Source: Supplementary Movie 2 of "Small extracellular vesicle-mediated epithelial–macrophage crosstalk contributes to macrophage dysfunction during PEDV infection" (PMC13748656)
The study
The authors ask whether small vesicles released by PEDV-infected pig intestinal epithelial cells act on macrophages, and test individual RNAs carried in those vesicles, using cultured cells and piglets.

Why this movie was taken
It is the treated half of a pair. Macrophages in a confocal dish were transfected with a synthetic mimic of one candidate microRNA, miR-190a; Movie 1 shows cells given a control RNA (miR-NC). LPS (1 μg/mL) was added at the start to enhance random migration. Stated imaging is one frame every 30 s for 30 min (LSM 980 confocal); the file holds more distinct frames than that implies, so exact frame timing is uncertain. Single panel, 512 by 512 pixels, transmitted light in grey, with a faint green overlay whose label is not stated for this movie. No clock or scale bar is visible in the first or last frame. The macrophage line is not named for this movie; probably porcine 3D4/21.

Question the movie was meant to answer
How do macrophages given miR-190a move over the recording, and how far do they travel from where they began?

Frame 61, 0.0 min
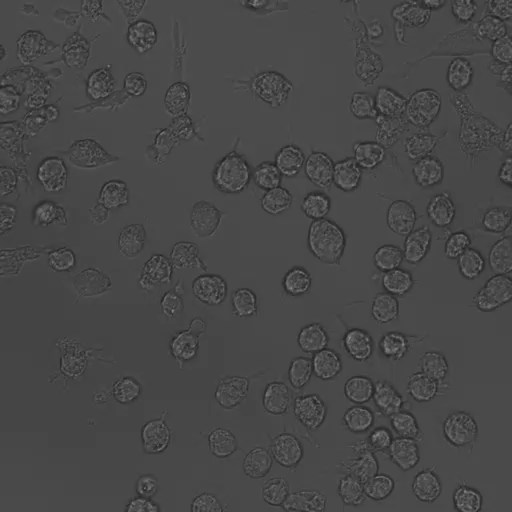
These are macrophages on the floor of a dish, and the experiment asks how far they wander once they carry extra miR-190a. From other work, a transfected microRNA mimic loads into Argonaute and lowers its target proteins over hours, so any effect on motility was probably largely in place before filming. LPS signals through TLR4 and can stimulate macrophage motility; added without a deliberate gradient, it should favour random rather than directed movement. To crawl, a macrophage pushes out an actin-driven front, grips the substrate and pulls in its rear with myosin.

At the outset most cells are compact and round to oval, with granular interiors and no broad leading edge, so the population looks weakly spread and mostly unpolarized. A minority is flattened or elongated, and one isolated cell extends several branched processes. Fine projections on many cells could be exploratory filopodia or retraction fibres left by earlier movement; a still image cannot separate them. One cell bears a smooth, rounded protrusion, possibly a bleb. Many cells touch in chains and clusters, where neighbours could hinder travel, while others have open substrate around them. This frame sets the starting positions; it shows neither speed nor a miR-190a effect, which needs the miR-NC comparison.

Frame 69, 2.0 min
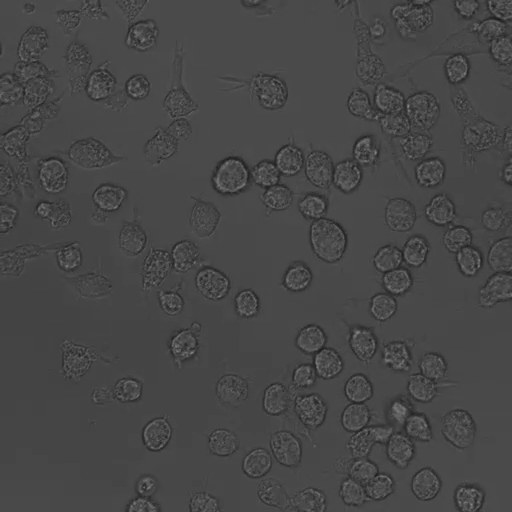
The macrophages are mainly remodelling their edges rather than travelling: most bodies stay within about a cell radius of their starting places. In the crowded lower cluster, one spread cell draws in and becomes compact, bright and blurred, probably as contraction lifts part of it out of focus. Its neighbour does the reverse, going from round to a long, flattened body with a narrow neck, consistent with actin-driven spreading through a tight space.

The smooth protrusion noted earlier shrinks to a small knob. This supports a bleb, which from other work is pulled back once an actin-myosin cortex rebuilds beneath its membrane. The isolated branched cell loses most of its processes and becomes angular, keeping one tether. A cell with a long trailing strand broadens at the opposite end, an early sign of front-rear polarity. These changes could precede migration, but none can yet be credited to miR-190a or LPS.

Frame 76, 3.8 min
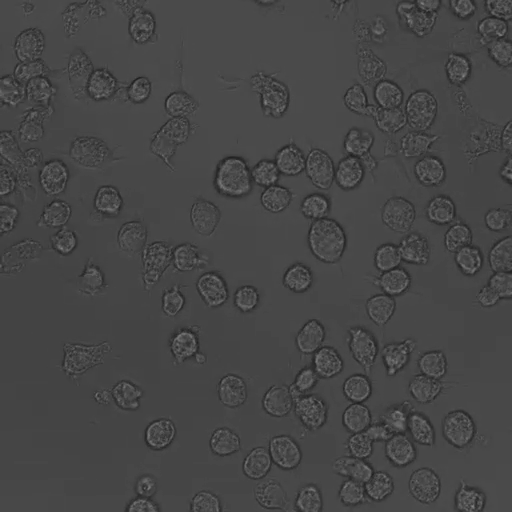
The macrophages retract and re-aim their edges, and few bodies gain ground. A flat cell on open substrate shrinks into a compact, bristly one, probably by myosin-driven contraction with release of adhesions. The long thin process near the upper-right cluster fades together with the thin sheet it springs from, so loss of contrast explains this at least as well as retraction.

One left-hand round cell does travel, moving by about 0.6 of a cell diameter, so these macrophages are able to translocate. The cell with the long trailing strand instead rounds up as its tail thins, so my earlier reading of front-rear polarity is weakened. Another cell ruffles and lengthens while fine strands stay behind at their old position, which favours retraction fibres over filopodia there. The angular isolated cell spreads a broad edge along the side of its former tether, probably by actin-driven protrusion. On the blebbing cell, a new knob appears on a different side after the first is gone, consistent with local, shifting weakness of the cortex.

In most cells, protrusion without sustained direction would yield little net displacement so far; whether miR-190a matters still needs the miR-NC comparison.

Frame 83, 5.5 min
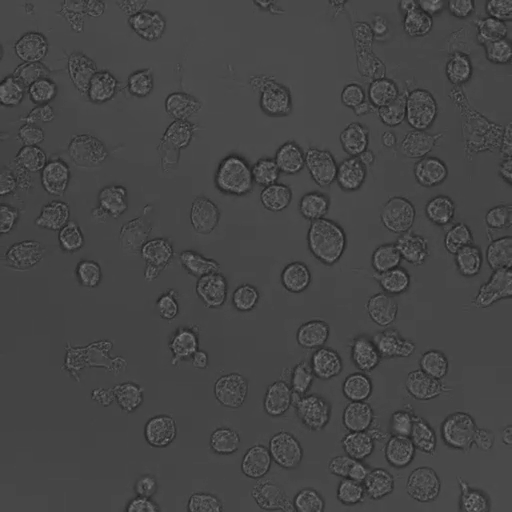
The macrophages alternate between spreading and rounding up, and a few now turn protrusion into short steps. The ruffled cell near the centre-left clump becomes a smooth, elongated body and shifts by about half a cell length until it meets its neighbour, consistent with actin-driven advance followed by rear contraction. In the lower group, a spindle-shaped cell rounds up while the cell beside it first compacts, then extends a lobe away from the contact. This resembles contact-guided repolarization, but chance is equally possible.

The isolated cell stretches into a thin sheet with concave sides and knobbed ends, probably anchored at its corners, so it spreads without travelling. The bristly cell becomes smooth and round, and the narrow-necked cell in the crowded cluster shortens again, so its earlier spreading was not sustained.

The blebbing cell's second knob has grown and persisted; in other cells a bleb is drawn back over about 1–2 min (PMC4632591), so my cortical-weakness explanation is less secure. Most bodies remain near their origins.

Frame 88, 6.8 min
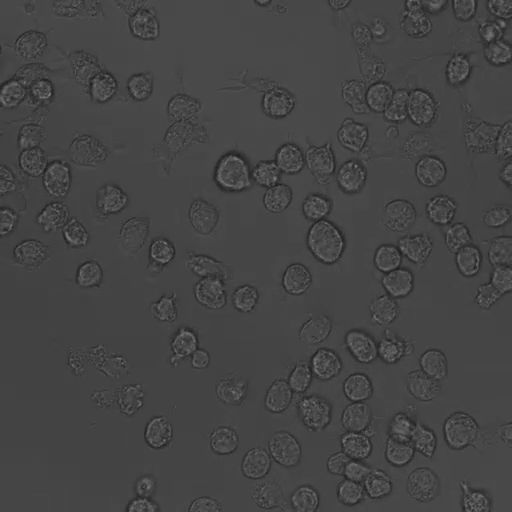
The macrophages keep switching between gripping and letting go of the dish, which still gives little net travel. Beside the centre-left clump, the lower cell of a stacked pair thins its single flat tail to fine strands and spreads on the other side into a thin, ragged sheet, probably through actin-driven protrusion and new adhesion. Below it, a pointed cell draws in its tail and becomes a smooth oval, and a nearby lobed cell rounds up, both consistent with myosin contraction.

In the lower group, the lobe extended away from the contact is now drawn back, which weakens my contact-guided repolarization reading. The isolated thin sheet grows patchy and knobbed, probably by uneven retraction, though fragmentation cannot be excluded. Near the top centre, a cell leaves branched strands behind while its body shifts by only about a tenth of a diameter, so this is mostly local retraction. The long process near the upper-right cluster is visible again where it lay before, so it had faded rather than been pulled in, and a focus shift toward the dish probably helps to reveal such strands. Any miR-190a effect remains untestable here without miR-NC.

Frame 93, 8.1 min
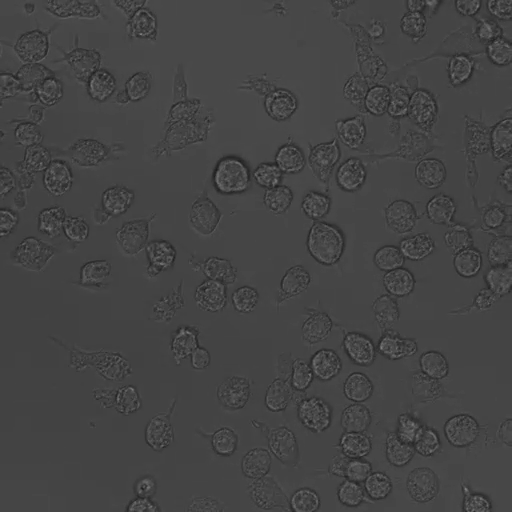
The macrophages shift toward spreading and polarizing, with several formerly smooth cells growing one dominant process while their bodies stay nearly in place. Cells on open substrate in the lower field taper into single thin extensions, and one near the right edge sends a pointed arm into free space; actin-driven protrusion is likely, though a retracting tail can look similar. The upper cell of the stacked pair sends a broad column away from its partner, which keeps its ragged sheet but redirects a corner. A compact cell below the centre-left clump flattens its lower side against thin lateral edges, probably as new adhesions form.

The isolated thin sheet regains a continuous, elongated body with a long strand, so my fragmentation alternative now looks unlikely. Smooth lobes also emerge from two left-hand cells, as blebs or early protrusions.

A focus shift may reveal some strands, but not these outline changes. Polarity is appearing before net travel, and it cannot be assigned to miR-190a or LPS.

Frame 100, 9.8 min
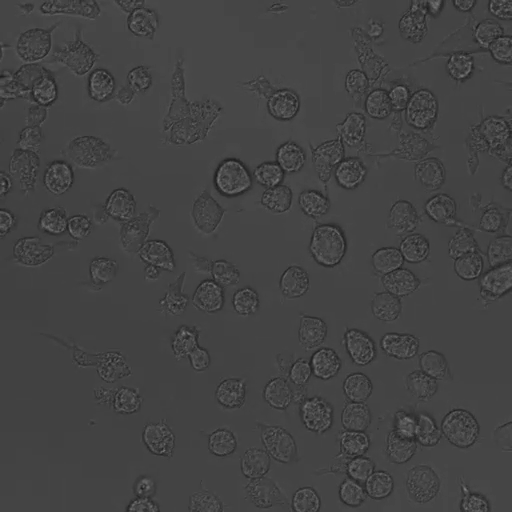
The macrophages now withdraw most of the single processes they had just grown, so I was too quick to read those as emerging polarity. The pointed arm near the right edge is pulled back into a broad body, and two tapered cells in the lower field become compact. Myosin contraction with weakened adhesion probably explains this; some processes may have been retracting tails all along.

A few cells do reposition. Among the left-hand cells, one spreads into the area of its knobby extensions, then draws together there as a flat oval, a small step by protrusion and contraction. In the stacked pair, the lower cell loses its old corner and keeps its ragged edge on the opposite side, so its spreading is redirected.

The isolated thin cell gathers its body at one end of a long tail, a clearer front-rear shape but still without much advance. Below the centre-left clump, three cells close into a chain, which could limit further movement. Net travel remains small, with any miR-190a effect unresolved.

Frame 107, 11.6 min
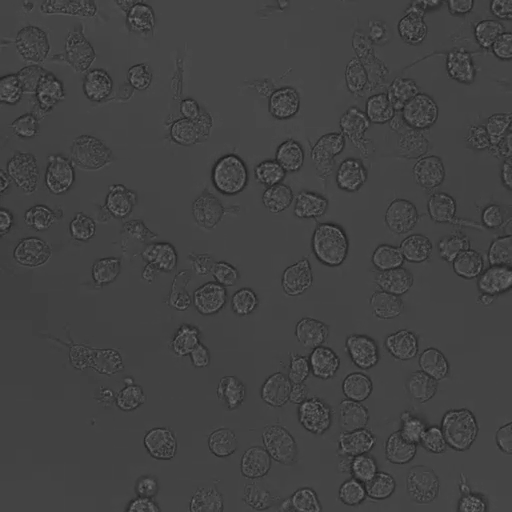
The macrophages are mostly pulling in again, and contacts that looked likely to hold them back prove short-lived. The ragged sheet of the stacked pair persists at first, then draws in quickly to a smoother outline as its neighbour's column thins to a strand and a small rounded body emerges between them. Myosin contraction after adhesions release would explain this, with the strand as a retraction fibre. Two touching left-hand cells separate, each shifting by only about 0.2–0.3 of a diameter; one narrows its trailing side to a tail and leaves a small remnant on the dish, so release of the rear accompanies a very short step.

The three-cell chain opens because its middle cell thins to a faint, granular remnant. Extreme flattening or loss of cell contents are both possible. The chain's upper cell and a cell to its left grow small rounded lobes, possibly blebs from cortical tension.

The isolated cell widens back along its tail into two lobes, so my clearer front-rear reading does not hold. Most bodies still stay near their origins.

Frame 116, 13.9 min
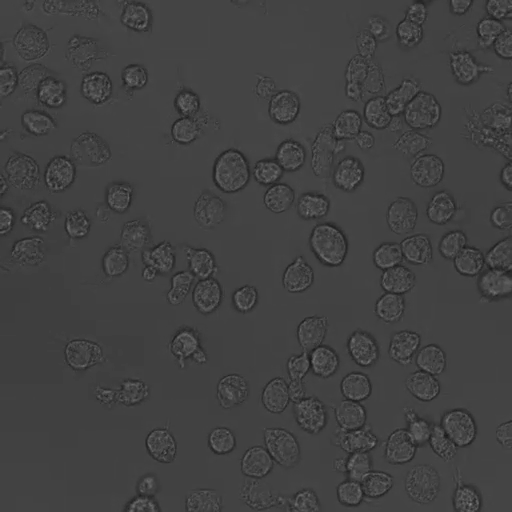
Most macrophages pull their thin extensions back into their bodies, while one cell beside the right edge does the opposite. A granular cell that lay flat there at the start, and had since drawn into a compact patch, fans out again with a radiating fringe beside a bright, rounded neighbour. Drawing in and then re-spreading is the behaviour of a living, adherent cell, so actin-driven spreading fits much better than rupture.

In the stacked pair, the upper column disappears as the small rounded body below it fills out, so that body was probably the column's own cell contracting. Its partner's sheet dwindles to granular traces. The isolated cell shortens into an oval at its tail-side lobe, cancelling its elongation.

Below the centre-left clump, thin granular material fills in as full cell bodies, one apparently by a neighbour shifting into it. Loss of contents, which I offered earlier, now looks unlikely; extreme flattening fits better. The recently separated left-hand cell rounds its narrow rear, ending its very short step. Most bodies remain near their origins.

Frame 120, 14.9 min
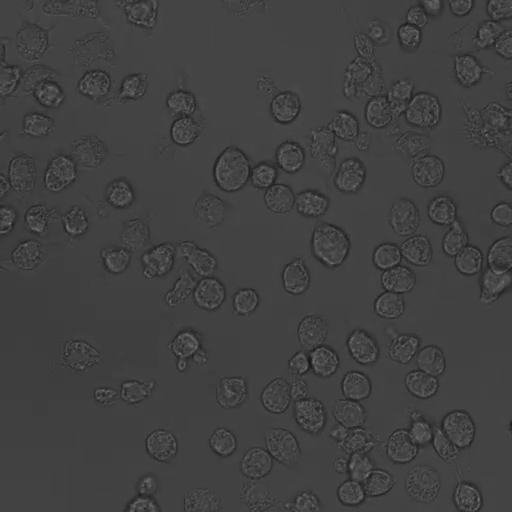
The macrophages are still trading protrusion in one cell for retraction in the next, but two now stretch in a definite direction. Among the right-hand contacts, a round cell narrows into a teardrop and reaches the neighbour above it while its base stays put, probably by actin-driven extension, so contacts can form as well as break. Below the centre-left clump, another cell pushes a blunt lobe away from its partner and lengthens.

Other cells gather in. In the lower group, the hourglass-shaped body rounds up as its neck thins. A bristly left-hand cell compacts away from a granular patch left on the dish, consistent with contraction pulling against lingering adhesions.

An upper-left cell spreads into a larger, fainter sheet with granules still visible, again fitting flattening, though I cannot confirm its membrane is intact. The right-edge cell keeps its ragged, fringed spread beside its rounded neighbour. Net travel remains small.

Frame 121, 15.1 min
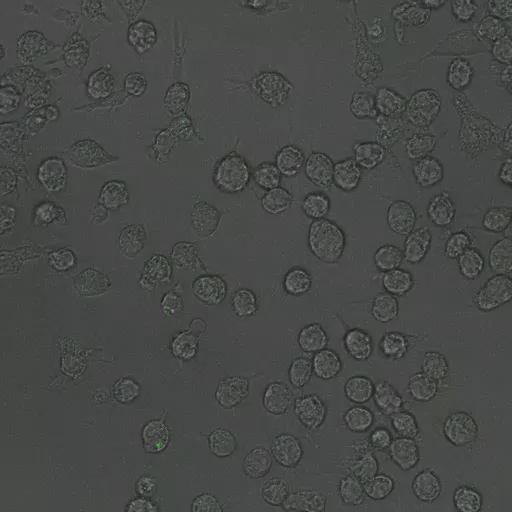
The macrophages did not really remodel this much between two consecutive frames. Every cell changes at once, far faster than actin protrusion or myosin contraction has worked so far, so the recording has probably jumped back to its start. The opening states reappear together: the isolated cell has its branched processes, the blebbing cell its single smooth lobe, and the strand-bearing cell its long strand.

If so, 14.9 min was the end of the run. It spans 60 frames, which at the stated 30 s makes 30 min, so my earlier rates are about twofold too fast. Comparing the run's two ends then gives net travel. Tracked bodies end a median of about 0.3 of a cell diameter from their origins; the two largest cells and the four-cell right-hand chain stay within half a diameter, and roughly one cell in ten moved a diameter or more. One of those is the bright, rounded cell in the crowded lower cluster, which may have been carried passively. Active edges with little displacement fit unsustained polarity, but miR-NC is still needed.

One lower-left cell contains a fluorescent spot, possibly endosomal cargo, though its label is unknown.

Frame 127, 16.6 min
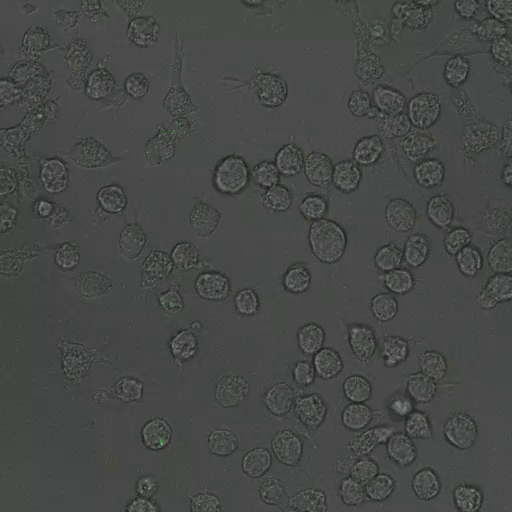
The macrophages repeat the opening two minutes event for event, so the restart I inferred at 15.1 min is now well supported. The branched cell loses its processes again, the smooth lobe shrinks to the same knob, and the strand-bearing cell broadens opposite its strand. Independent cells would not reproduce this by chance, so it adds nothing to net travel or to a miR-190a effect.

The replay does clarify order in the crowded lower cluster. One spread cell compacts and blurs first, then its neighbour lengthens with a narrow neck. Contraction may have freed space, though coincidence is possible. The neighbour's round part already bordered flat, granular material at the start, so my round-to-long reading may partly describe one cell stretching between two ends.

The fluorescent spot stays near the same edge of its cell as that cell rounds and loses its tail, fitting retained internal or surface-bound cargo; the label remains unknown.

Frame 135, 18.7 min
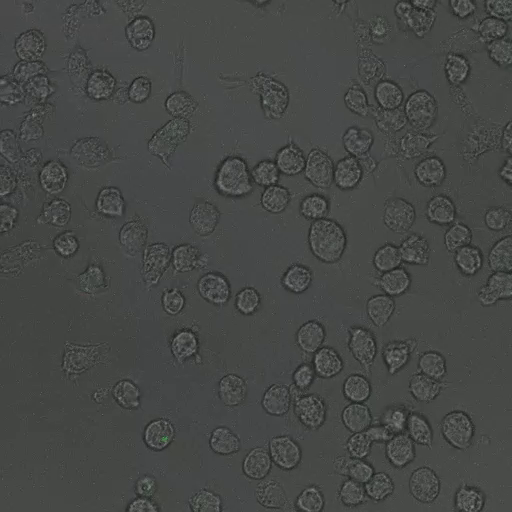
The macrophages are still replaying their early minutes, again in the same sequence, so this adds no new travel.

The compact, blurred cell in the crowded lower cluster dims somewhat and shows more internal structure as it sinks between its neighbours, but it stays bright and rounded. It may have begun to settle back toward the dish after rounding up; renewed adhesion is not shown. Above that cluster, a round cell first sends out a thin process, then tapers and leans slightly toward it. A retracting tail would leave the body moving away, so actin-driven extension that then grips is likelier. The spindle-shaped cell beside it lengthens its tail toward a round neighbour.

At the right edge, a faint granular patch gathers into a compact, bounded cell. Such patches can therefore be intact, flattened macrophages, which agrees with the nearby granular cell that drew in and spread again. The fluorescent spot stays with its cell.

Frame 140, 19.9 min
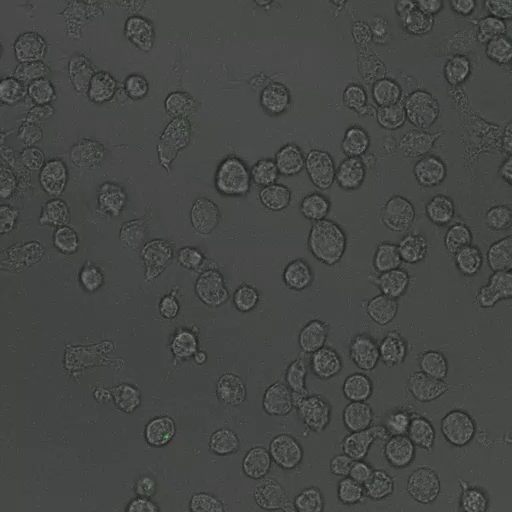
The macrophages are still in the replayed stretch, so this adds no net travel, but the repeat settles some cell identities. In the crowded lower cluster, the round cell and the elongated body against it draw into one pear-shaped cell with a neck. This supports one cell stretching between two ends, with contraction probably now gathering it toward the round end.

Above that cluster, the spindle-shaped cell withdraws the tail I had taken to be gripping and rounds up, shortly after its right-hand neighbour compacts, so any hold was brief. Meanwhile a small cell between neighbours lengthens into a curved bridge, probably by actin-driven spreading along them.

Near the top centre, a ruffled cell rounds abruptly late in the interval and leaves granular strands behind, consistent with contraction overcoming its last adhesions. At the left edge, another ragged patch becomes a bounded oval, again favouring intact flattened cells. The blebbing cell's knob rounds into a stalked sphere without retracting, more persistent than an ordinary bleb.

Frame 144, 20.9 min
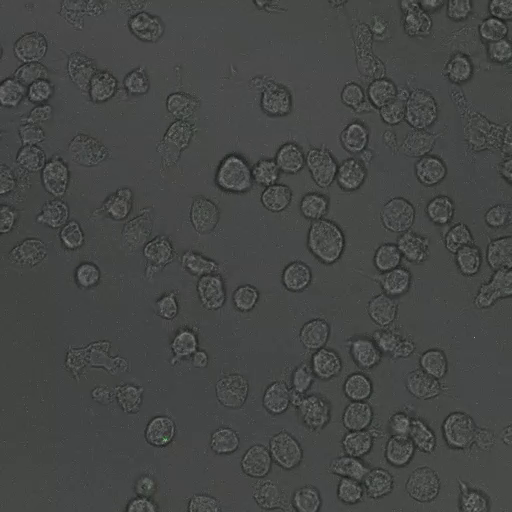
The macrophages are still replaying early minutes, so net travel gains nothing new, but the repeat shows how a short step is built. Below the centre-left group, one cell already has a thin flat process reaching its lower neighbour; its bright, compact body then lengthens into that process. Protrusion comes first and the body follows, as expected when an actin-driven extension grips before contraction moves cytoplasm forward. Nearby, a ragged cell grows a small rear tail, then draws up and away from it, briefly showing a front and a rear.

Elsewhere, contraction dominates. The bristly cell passes through a short spindle before becoming smooth and round. The lower cell of the stacked pair gathers at its upper end while its tail thins to a faint sheet.

Near the top centre, ruffled material now sits against the rounded cell where its strands were, so my reading that its last adhesions had given way was premature. The blebbing cell's knob enlarges and looks granular, more like a cytoplasm-filled lobe than an ordinary bleb.

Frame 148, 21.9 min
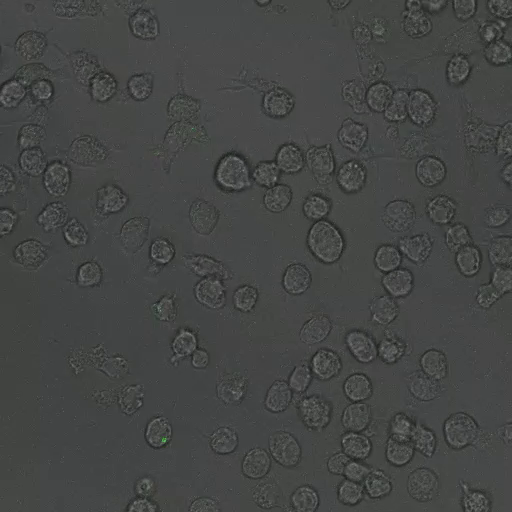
The macrophages are still replaying early minutes, so net travel is unchanged, but the repeat separates real remodelling from thin material merely becoming easier to see. Beside the centre-left clump, the lobed cell loses its side process first, then its upper lobe, and rounds with little displacement, probably through myosin contraction after adhesions weaken.

In the stacked pair, the lower cell loses its compact, dark-rimmed profile before corners spread to both sides, fitting flattening followed by actin-driven protrusion, while its tail narrows to a point. In the lower group, one cell draws its lobe back as its neighbour becomes a smooth oval.

The isolated sheet stays continuous until the last moments, then turns patchy as fine strands become visible elsewhere; a focus shift could contribute, weakening my uneven-retraction reading. Near the top centre, ruffled material thins into branched strands, yet the body barely shifts, so local retraction fits better than a migration step.

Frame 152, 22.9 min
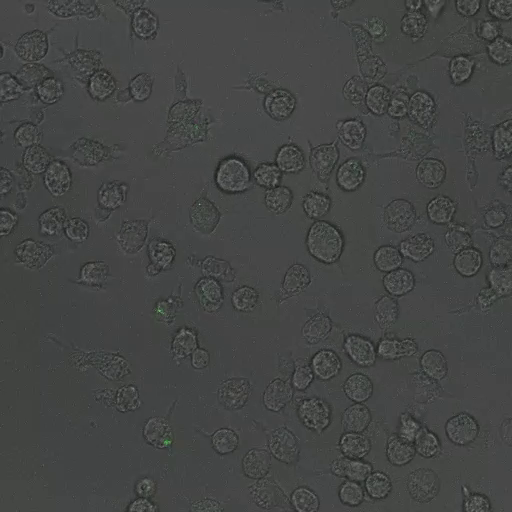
The macrophages are still replaying early minutes, so net travel is unchanged, but the repeat shows how they begin to polarize. Near the centre, a round cell tapers quickly into a teardrop late in the interval while its body stays put. A retracting tail would trail a departing body, so actin-driven extension is likelier here, despite my 9.8 min doubt.

In the stacked pair, the upper cell's column fills out along a thin strand that was already present, suggesting cytoplasm entering an anchored process. The lower cell draws in its downward tail as a side corner broadens, so one protrusion replaces another.

Two left-hand cells become irregular before smooth lobes emerge from them. The lobes persist rather than retracting at once, modestly favouring protrusions over ordinary blebs.

The isolated sheet shows its strand before its body looks continuous again. Many fine strands sharpen together, so focus probably contributes. The fluorescent spot stays opposite its cell's new process.

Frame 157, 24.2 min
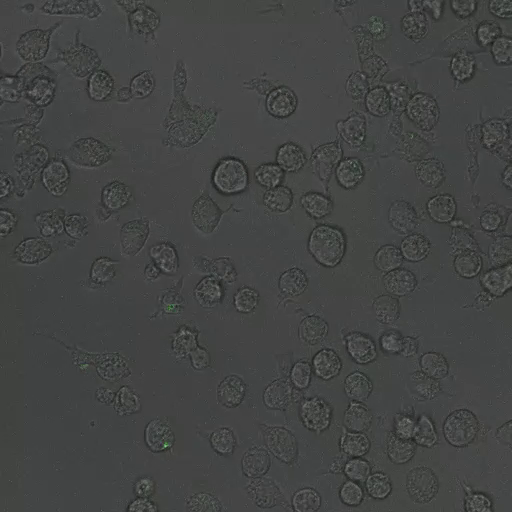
The macrophages are still replaying early minutes, so net travel is unchanged, but the repeat shows how briefly polarity lasts. Over about two and a half minutes, at 30 s per frame, the teardrop-shaped cell near the centre draws back its point and becomes rounder, leaving a thin curved strand, and the fluorescent-spot cell withdraws its process while the spot stays at the opposite edge. Weakened adhesion and myosin contraction probably explain both.

In the stacked pair, the lower cell keeps its outer corner at first, then draws it in, while the ragged opposite edge persists; retention of one side, rather than new growth there, redirects its shape. The left-hand cell with knobby extensions fills them with granular material and stretches along them while its rounded part has hardly moved, so the protrusion comes before the small step I noted at 9.8 min.

Renewed exploration also occurs: a rhomboid cell below the centre-left clump grows a thin process that forks, probably actin-driven, without its body following.

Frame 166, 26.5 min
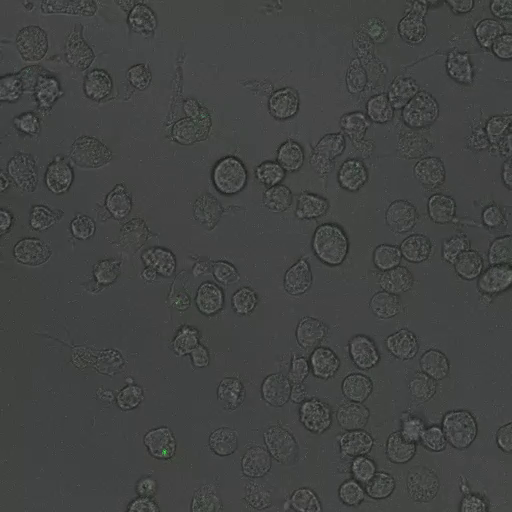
The macrophages are still replaying earlier minutes, so net travel is unchanged, but the repeat shows them discarding one front and trying another. The teardrop-shaped cell near the centre, which had just drawn back, puts out a new point on the side away from its leftover curved strand, while its body shifts only slightly. This fits brief, redirected actin-driven protrusion. A left-hand oval sends a process inward, then withdraws it within a few minutes without following. The left-hand cell that had stretched along its knobby extensions does follow: it leaves its old place and gathers over them, its centre moving by roughly half a diameter, a genuine short step of protrusion then contraction.

The middle cell of the three-cell chain first broadens ragged edges, then fades to granular material, supporting flattening over loss of contents. In the stacked pair, the sheet gathers late, as the small rounded body appears.

The two touching left-hand cells part by small shifts, one leaving a remnant at its rear. In the lower right group, two abutting bodies join through a peanut shape into one oval, probably a single constricted cell gathering itself.

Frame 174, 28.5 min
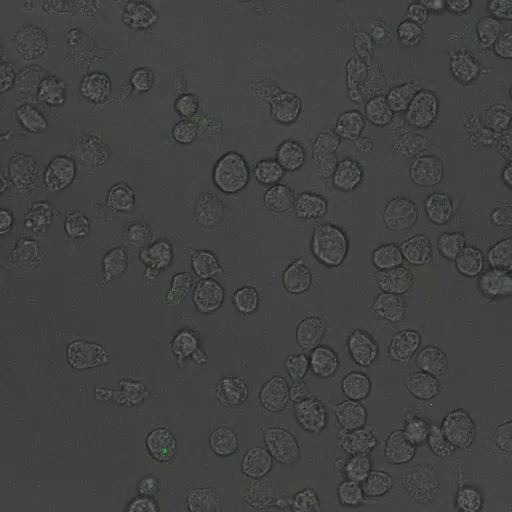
The macrophages are still replaying earlier minutes, so net travel is unchanged, but the repeat shows material left at an old edge can be shed or reused. In the stacked pair, the lower cell's body is soon round inside a thin, smooth-edged margin, and that margin then breaks up within about a minute, at 30 s per frame, as the small body beside it fills out. A faint granular patch with fluorescent specks stays outside. Contraction has probably outpaced release of adhesions, though the patch could be a still-attached thin margin and the label is unknown.

Near the top centre, the round cell bulges late into its old ruffled strands and becomes pear-shaped, suggesting they remained attached and cytoplasm re-entered them.

Below the centre-left clump, two bodies draw into one, so my "neighbour shifting" reading at 13.9 min was probably a single constricted cell gathering itself. The isolated cell first loses its tail, then shortens to an oval from the far end. Meanwhile a left-hand oval turns ragged and flat: spreading and rounding continue side by side.

